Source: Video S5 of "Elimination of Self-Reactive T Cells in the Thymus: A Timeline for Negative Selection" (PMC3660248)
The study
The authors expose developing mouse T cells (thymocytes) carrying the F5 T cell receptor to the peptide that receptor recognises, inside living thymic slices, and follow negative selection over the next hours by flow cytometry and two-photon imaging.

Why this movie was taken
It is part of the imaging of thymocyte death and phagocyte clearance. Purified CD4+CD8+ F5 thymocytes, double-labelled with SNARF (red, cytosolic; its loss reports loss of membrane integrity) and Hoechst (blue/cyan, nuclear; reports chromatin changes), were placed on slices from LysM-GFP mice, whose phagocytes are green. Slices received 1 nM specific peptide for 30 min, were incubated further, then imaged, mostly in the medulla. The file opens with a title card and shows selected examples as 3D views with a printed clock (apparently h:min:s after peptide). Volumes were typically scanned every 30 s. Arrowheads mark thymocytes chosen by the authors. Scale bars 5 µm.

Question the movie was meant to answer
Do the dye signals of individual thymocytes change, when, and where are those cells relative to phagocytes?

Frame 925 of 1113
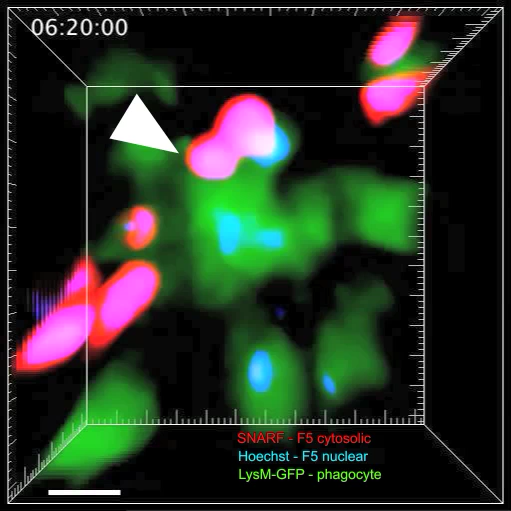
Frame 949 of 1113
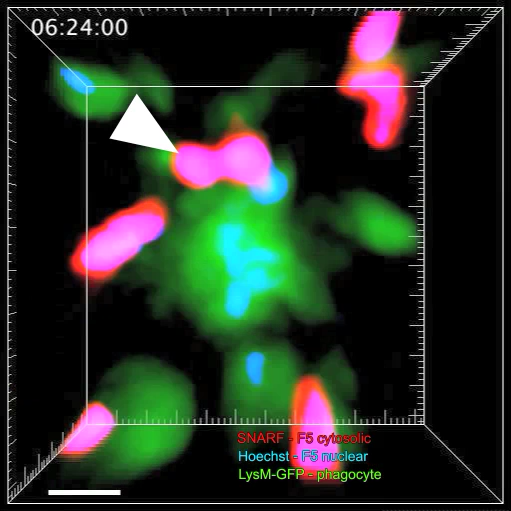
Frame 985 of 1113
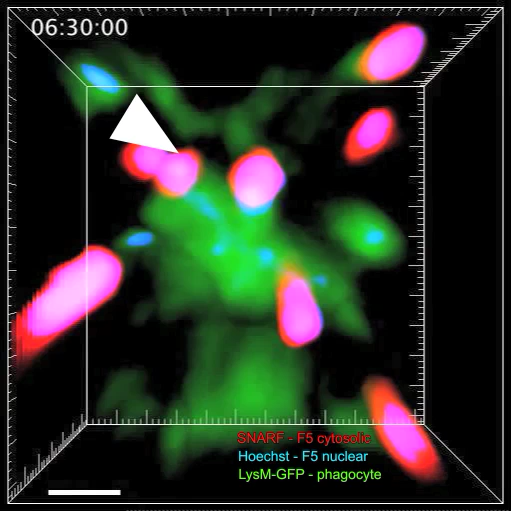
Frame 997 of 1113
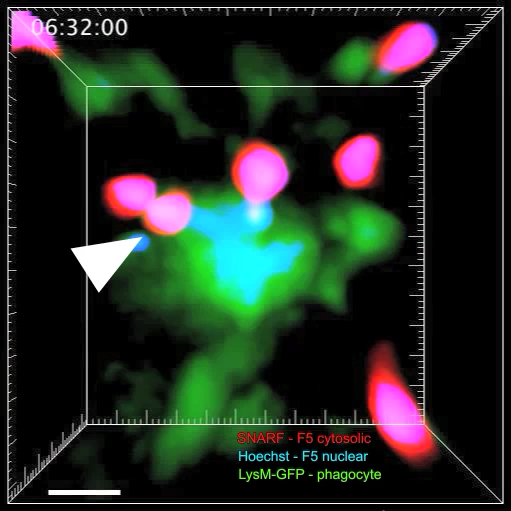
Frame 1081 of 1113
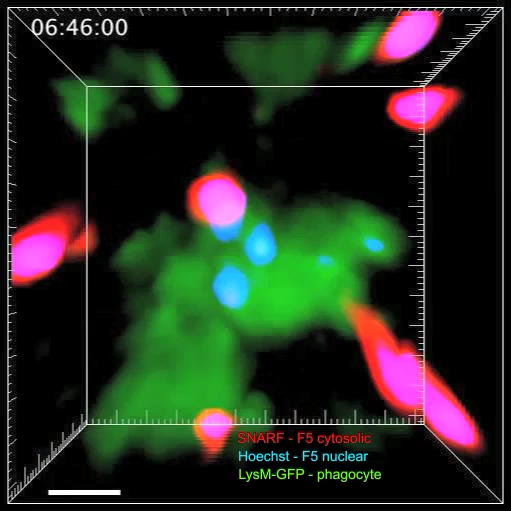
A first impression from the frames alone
Earlier remains may gather at the site where the next thymocyte is taken up, before its dye is lost. Seen: in example 4 a Hoechst streak points toward the marked thymocyte at 6:30:00, a broad Hoechst arm reaches it at 6:32:00 and lies beside it at 6:34:00, all while it is SNARF-bright and not enclosed. In example 1 a Hoechst-bright, SNARF-poor body appears at the entering tip from about 8:32 and merges with the new corpse. In example 3 small Hoechst spots touch the thymocyte from the start. Inference: a phagocyte may move older phagosomes or lysosome-rich compartments to the new cup, and fusion could expose the newcomer to a mature compartment and help explain the very quick SNARF loss. Alternatives: chance in cells crowded with remains, depth overlap, or Hoechst material drawn out of the target itself. Established: macrophages can deliver internal membranes to forming phagosomes.

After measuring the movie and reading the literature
Old corpse remains do not clearly gather beforehand
In one of the filmed events old DNA-stained remains appear next to a thymocyte about to be swallowed, but one neighbour on the same phagocyte lay as close and kept its dye to the end of the film, and one other phagocyte with no visible remains still took up a thymocyte, so these few movies do not show that remains are brought to the spot or help to kill the cell.

The deciding test, 3D distance from old remains to the entry site against random sites, cannot be run on these rendered movies. What follows is two-dimensional and rests on few events: four in Video S5 and two further ones in Video S6.

The proposal is that a phagocyte moves remains of earlier corpses to the place where it will take up the next thymocyte, and that this might speed loss of SNARF.

The picture is partly real in example 4. A Hoechst streak points at the marked thymocyte at 6:30, an arm meets it at 6:32, and signal lies beside it at 6:34. The contact is in the closest 3-6% of outline sites, and the gap had fallen from 19.4 to 2.8 pixels since 6:28. Other cells touching the outline were seldom so near: 2 of 23 object-steps lay within 5 pixels. These points favour the first reader.

Three checks weigh against it. One neighbour on the same phagocyte lies within 4.2 pixels of remains at 15 of 16 steps, some of them merged with other cells, and keeps its SNARF to the end; whether it was taken up later is unknown. Hoechst rises over the whole phagocyte at 6:32 and then falls, with the share near the target steady at 15-17%. Figure 6C shows the same event at the same times without an arm, though in a different display. The movie's blue channel is clipped in places.

The other events do not rescue it. In example 1 the body at the entering tip may come from the target itself or from older remains. In example 2 old bodies stay separate while the newcomer loses SNARF. In example 3 spots touch the target for minutes, it leaves and returns, and loss comes later. In Video S6 example 1 a phagocyte with no visible remains takes up a thymocyte whose SNARF then fades; in example 3 a neighbouring body stays separate. S6 example 2 repeats S5 example 4.

The best reading, about 70%, is crowding, overlap and display. Cause and mechanism are untested: no lysosome label or perturbation was used. Delivery of endosomes or lysosomes to cups is known elsewhere; in zebrafish microglia, the nearest case, lysosomes mostly wait in the soma. The thymic follow-up leaves the killing mechanism open. The source paper does not discuss where earlier remains lie. A fixed uptake side of the phagocyte is not excluded.

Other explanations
1) Directed movement of old phagosomes or lysosome-rich compartments to the entry site: about 10%. For: the shrinking gap, the 2 of 23 tally, a tip body before merger in example 1. Against: the one neighbour, the constant arm share, no arm in Figure 6C, separate bodies in example 2. No organelle label or perturbation exists to test it.

2) Static association: thymocytes dock at a side of the phagocyte that already holds remains. About 15%. For: the persistent neighbour, the example 3 spots, the 2 of 23 tally. Against: the marked cell's gap changed. Cannot be separated from chance with so few events.

3) Hoechst material drawn out of the target itself: about 50% for example 1 only, minor for example 4. For: contiguity and growth as the target's Hoechst falls. Against: a faint body near the tip from 8:30:30, intermediate red/blue ratios of 0.5-0.7.

4) Fusion with old remains causes the fast SNARF loss: under 5%. Against: S6 example 1, example 2, and the neighbour. Fusion with unlabelled lysosomes is untested.

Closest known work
Nearest: PMC9674339 (opened). Zebrafish microglia engulf one neuron at a time; the centrosome and a Rab5 endosome cloud move to the forming phagosome, while lysosomes stay mostly in the soma and fuse once the phagosome arrives. Same idea of polarised delivery; different organelle and cell, and no old corpses moving out to the cup. What would be left as new is movement of corpse-laden phagosomes to the cup, which these movies do not show.

PMC7360967 (opened): lysosomes rapidly appose nascent phagosomes and immobilising them blocks bead uptake; directed versus chance movement left open.

PMC10356898 (opened): Protrudin-driven late endosomes/lysosomes move to cups in an epithelial line taking up dead cells.

PMC6957271 (opened, passages): thymic follow-up; phagocytosis promotes thymocyte death, killing mechanism stated as unknown.

PMC6978423 (abstract only): lysosomal channels in large-particle uptake.

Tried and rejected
Not runnable: 3D distance test, organelle labelling, microtubule disruption. Run: target against 2D outline sites (close) and against one neighbour (equally close) and other contacts (2 of 23 object-steps within 5 px, against my reading). Arm share of total Hoechst (constant). The lower old spot of example 1 could not be followed to the tip. Arm sought in Figure 6C: absent. Necessity in Video S6: fails in 1 event. Segmentation contacts may include the blue fringe of live cells, though thin rims were opened away.

